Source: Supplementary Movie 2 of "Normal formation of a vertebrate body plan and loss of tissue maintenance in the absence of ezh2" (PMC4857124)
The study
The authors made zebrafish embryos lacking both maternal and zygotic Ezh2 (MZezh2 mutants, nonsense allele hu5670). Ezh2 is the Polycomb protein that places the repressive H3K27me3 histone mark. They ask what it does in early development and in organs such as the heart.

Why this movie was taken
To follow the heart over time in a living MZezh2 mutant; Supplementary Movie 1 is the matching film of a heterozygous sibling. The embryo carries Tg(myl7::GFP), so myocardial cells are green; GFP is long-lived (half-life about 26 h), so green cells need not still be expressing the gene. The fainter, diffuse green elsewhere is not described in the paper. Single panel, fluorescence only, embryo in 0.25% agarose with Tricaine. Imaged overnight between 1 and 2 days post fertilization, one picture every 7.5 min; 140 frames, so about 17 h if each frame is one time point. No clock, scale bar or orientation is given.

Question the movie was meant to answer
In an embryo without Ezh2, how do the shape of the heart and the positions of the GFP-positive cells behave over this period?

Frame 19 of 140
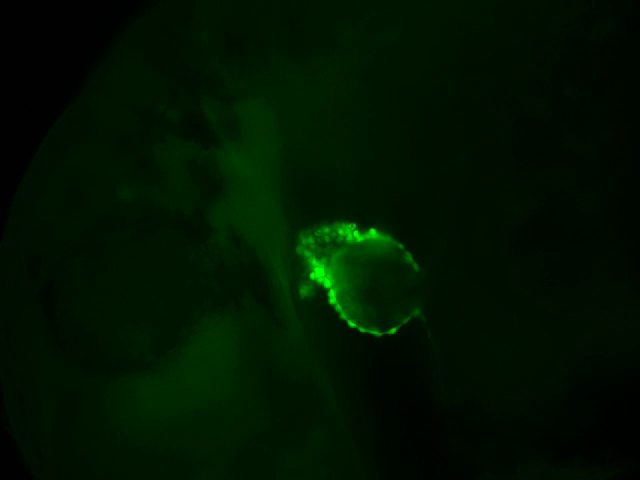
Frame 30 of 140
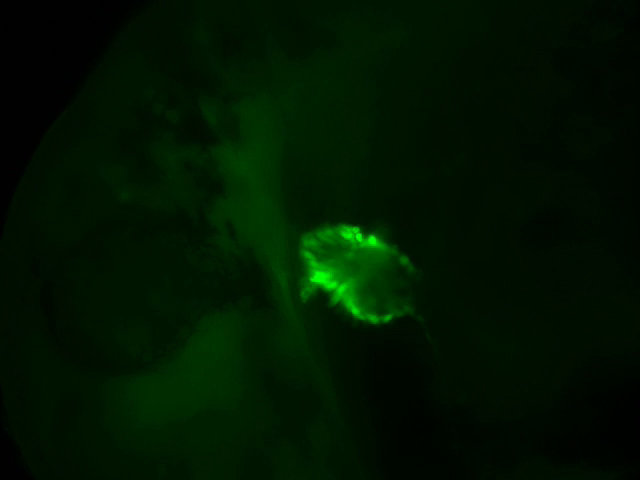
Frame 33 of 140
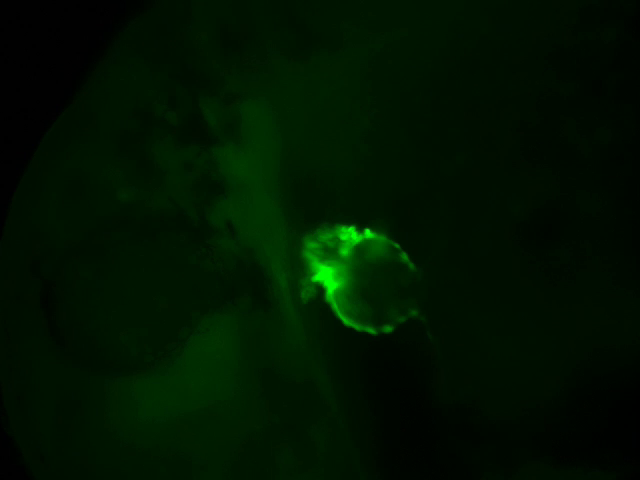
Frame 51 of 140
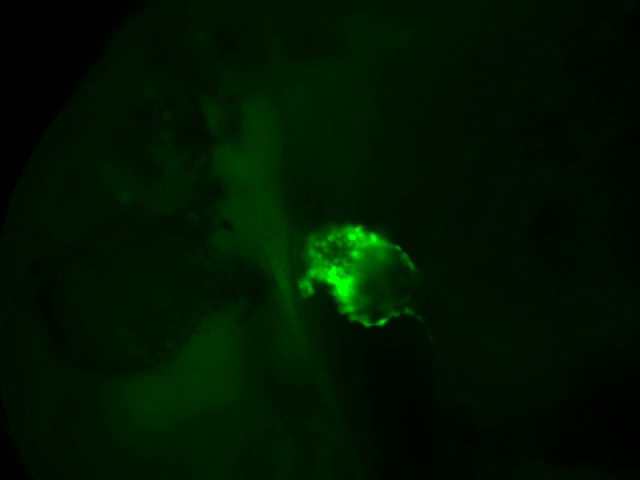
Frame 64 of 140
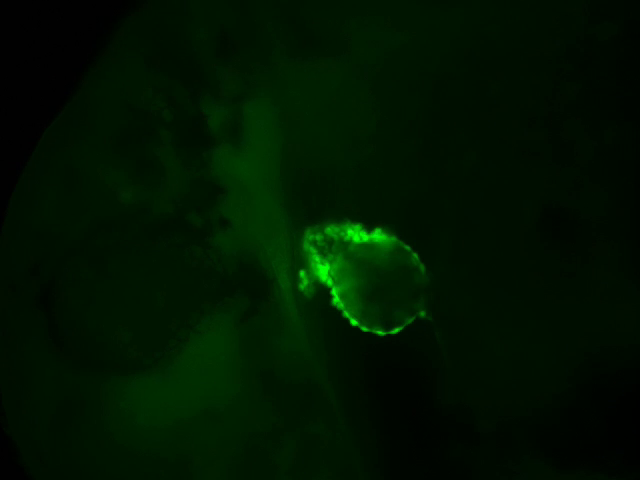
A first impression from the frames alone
Cardiomyocytes leave a beating heart mainly at the two visible edges of the atrioventricular boundary, one edge after the other. Frames: a clump and then a bridging wall cell separate beside the waist (11-64). Later, single cells, a stalk and a lip cell come free at the opposite groove (67-114). The rest of the atrial row stays continuous through repeated contraction and refilling. In one optical section, the waist and groove could be two cuts through the same canal ring, so the two sites may be one weak ring. Established: in other zebrafish mutants with weakened myocardium, cardiomyocyte extrusion is commonest at the canal and depends on contraction. Inference: loss of Ezh2 may lower cohesion where strain or curvature is highest, or where a canal-specific gene programme is misregulated.

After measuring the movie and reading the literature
Heart muscle cells shed at two places
In the one filmed zebrafish embryo lacking Ezh2, heart muscle cells come away from the beating heart first at the head-facing corner of the ventricle and later at the groove between the chambers, but the film cannot show that both places belong to one weak ring.

The decisive tests could not be made: there is no second mutant film, canal marker, third dimension or stopped heart. What follows concerns one embryo.

At this age the zebrafish heart is a single-layered muscle tube whose cells must hold together while it beats. Here some do not. Drift and saturation do not explain it. I catalogued seven shedding events by eye at two sites.

At the head-facing corner of the ventricle, a blur present from frame 4 becomes a round body at frame 11, its origin unseen. A bright wall cell bulges and joins it at frames 44-64. The clump then drifts toward the pericardial wall, uncoupled from the beat. At the opposite groove an atrial-lip cell leaves at 67-72, a ventricular-side stalk at 70-88, and other pieces by 101, 114 and 121-132. The atrial row stays continuous in the plane. The first reader's sequence is largely right.

The location claim is weaker. Six of seven events lie within 20 px of a waist or groove landmark, but only three within 15 px, and the two corner events lie on the ventricular side, a few cell widths from the waist. Two random sites would both fall within 22 px about 7% of the time, with landmarks chosen afterwards. Against the claim, a cell bulging at the waist is not clearly seen to leave, the inflow end is unresolved, and heart signal falls without a located cause. My automatic counts failed and cannot show that other regions are spared.

The sibling shows no such loss in 29 inspected frames, though its brightness could hide faint fragments.

The paper already reports detachment from, apparently, both chambers, and Fig. 6b arrows mark the left clump and then the groove. It does not, in the text read, localise this to the atrioventricular boundary. Fig. 6a shows displaced patches beyond both poles, which does not suggest a canal-only loss.

Elsewhere, snai1b mutants extrude cells most often at the canal, klf2 mutants need contraction for it, and Cyp26-deficient hearts were filmed losing ventricular cells at 40-52 hpf. In llgl1 work even wild-type extrusions cluster near the canal, so position does not reveal cause.

Shedding at two sites, in this order, is real and already in the source. One weak atrioventricular ring is possible, about one in five. Cause and mechanism are untested. Hour labels and frame interval disagree by eye-matching, so I give frames.

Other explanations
1. Site 1 belongs to the ventricular outer face or arterial side, not the canal (about 50%). For: measured distance, ventricular side, head-facing position; in Fig. 6a at 1.5 dpf one displaced myl7 patch lies ahead of the arterial end and one far lateral near the venous end. Against: the bright knot runs from corner to waist, and fixed positions need not mark exit points.

2. Visibility bias (about 40%, overlapping). For: single widefield plane; cells are seen best at profile edges and concavities; the clump enters focus at frame 11. Against: the long atrial profile is equally visible and shows no clear loss.

3. First clump never part of the heart wall (about 20%, that clump only). For: blur present from frame 4, origin not seen, and a diffuse myl7 fan at the arterial end in 1 dpf mutants. Against: a wall cell is seen joining it, and groove cells start in the wall.

4. Shedding of dying cells (about 25%). For: ring-like and fragmenting pieces at 84-87 and 121-132; cells that leave Cyp26-deficient hearts die. Against: whole-mount active caspase-3 unchanged at 2 dpf, which does not test individual free cells.

5. Drift or focus artefact (under 5%). Against: static registration and persistent separation.

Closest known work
NEAREST FOR THE FILM: PMC4857124 (source, opened): same movie, detachment reported, both sites arrowed in order; no AV localisation.

NEAREST FOR THE LOCATION CLAIM: PMC8216718 (snai1b, opened at passages): outward cardiomyocyte extrusion, a higher share in the AV canal, from 48 hpf, quantified in 24 mutant hearts. Same kind of loss and proposed place; different gene.

PMC5125711 (Cyp26 deficiency, opened at passages): time lapse at 40-52 hpf in Tg(myl7:EGFP); ventricular cardiomyocytes extruded into the pericardial space and dying after exit, never in controls; linked to polarity and mmp9.

PMC6329608 (klf2, opened at passages): extrusion requires contractility, with mislocalised N-cadherin; examined at later stages.

PMC11234374 (llgl1, opened at passages): wild-type extrusion lies near the AV canal while mutant extrusion is spread through the ventricle, so nearness to the canal does not identify a mutant-specific cause.

PMC6416260 (rnf2, opened at passages): Polycomb mutant with stringy heart and no defined canal at 3 dpf; no shedding in passages read.

PMC6803366 (MZezh2 follow-up, opened at passages): tbx2a, tbx3a and tbx5a expression scattered around the heart; no detachment study in passages read.

LEFT AS NEW: only the frame-by-frame account and wall distances in this one embryo; the AV-ring idea is an untested extension.

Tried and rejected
Drift and saturation: excluded. Automatic detached-blob counts, three versions: failed their positive control and discarded. Beat coupling of the clump: absent. Random-placement test: 4-7%, with landmarks chosen afterwards and two sites, so not proof. Sibling checked on 29 frames: no loss at groove or waist seen, but its ventricle is far brighter and its view differs, so faint fragments could be masked. Tests needed but impossible here: second mutant, canal marker, three-dimensional map, stopping the beat, junction staining.

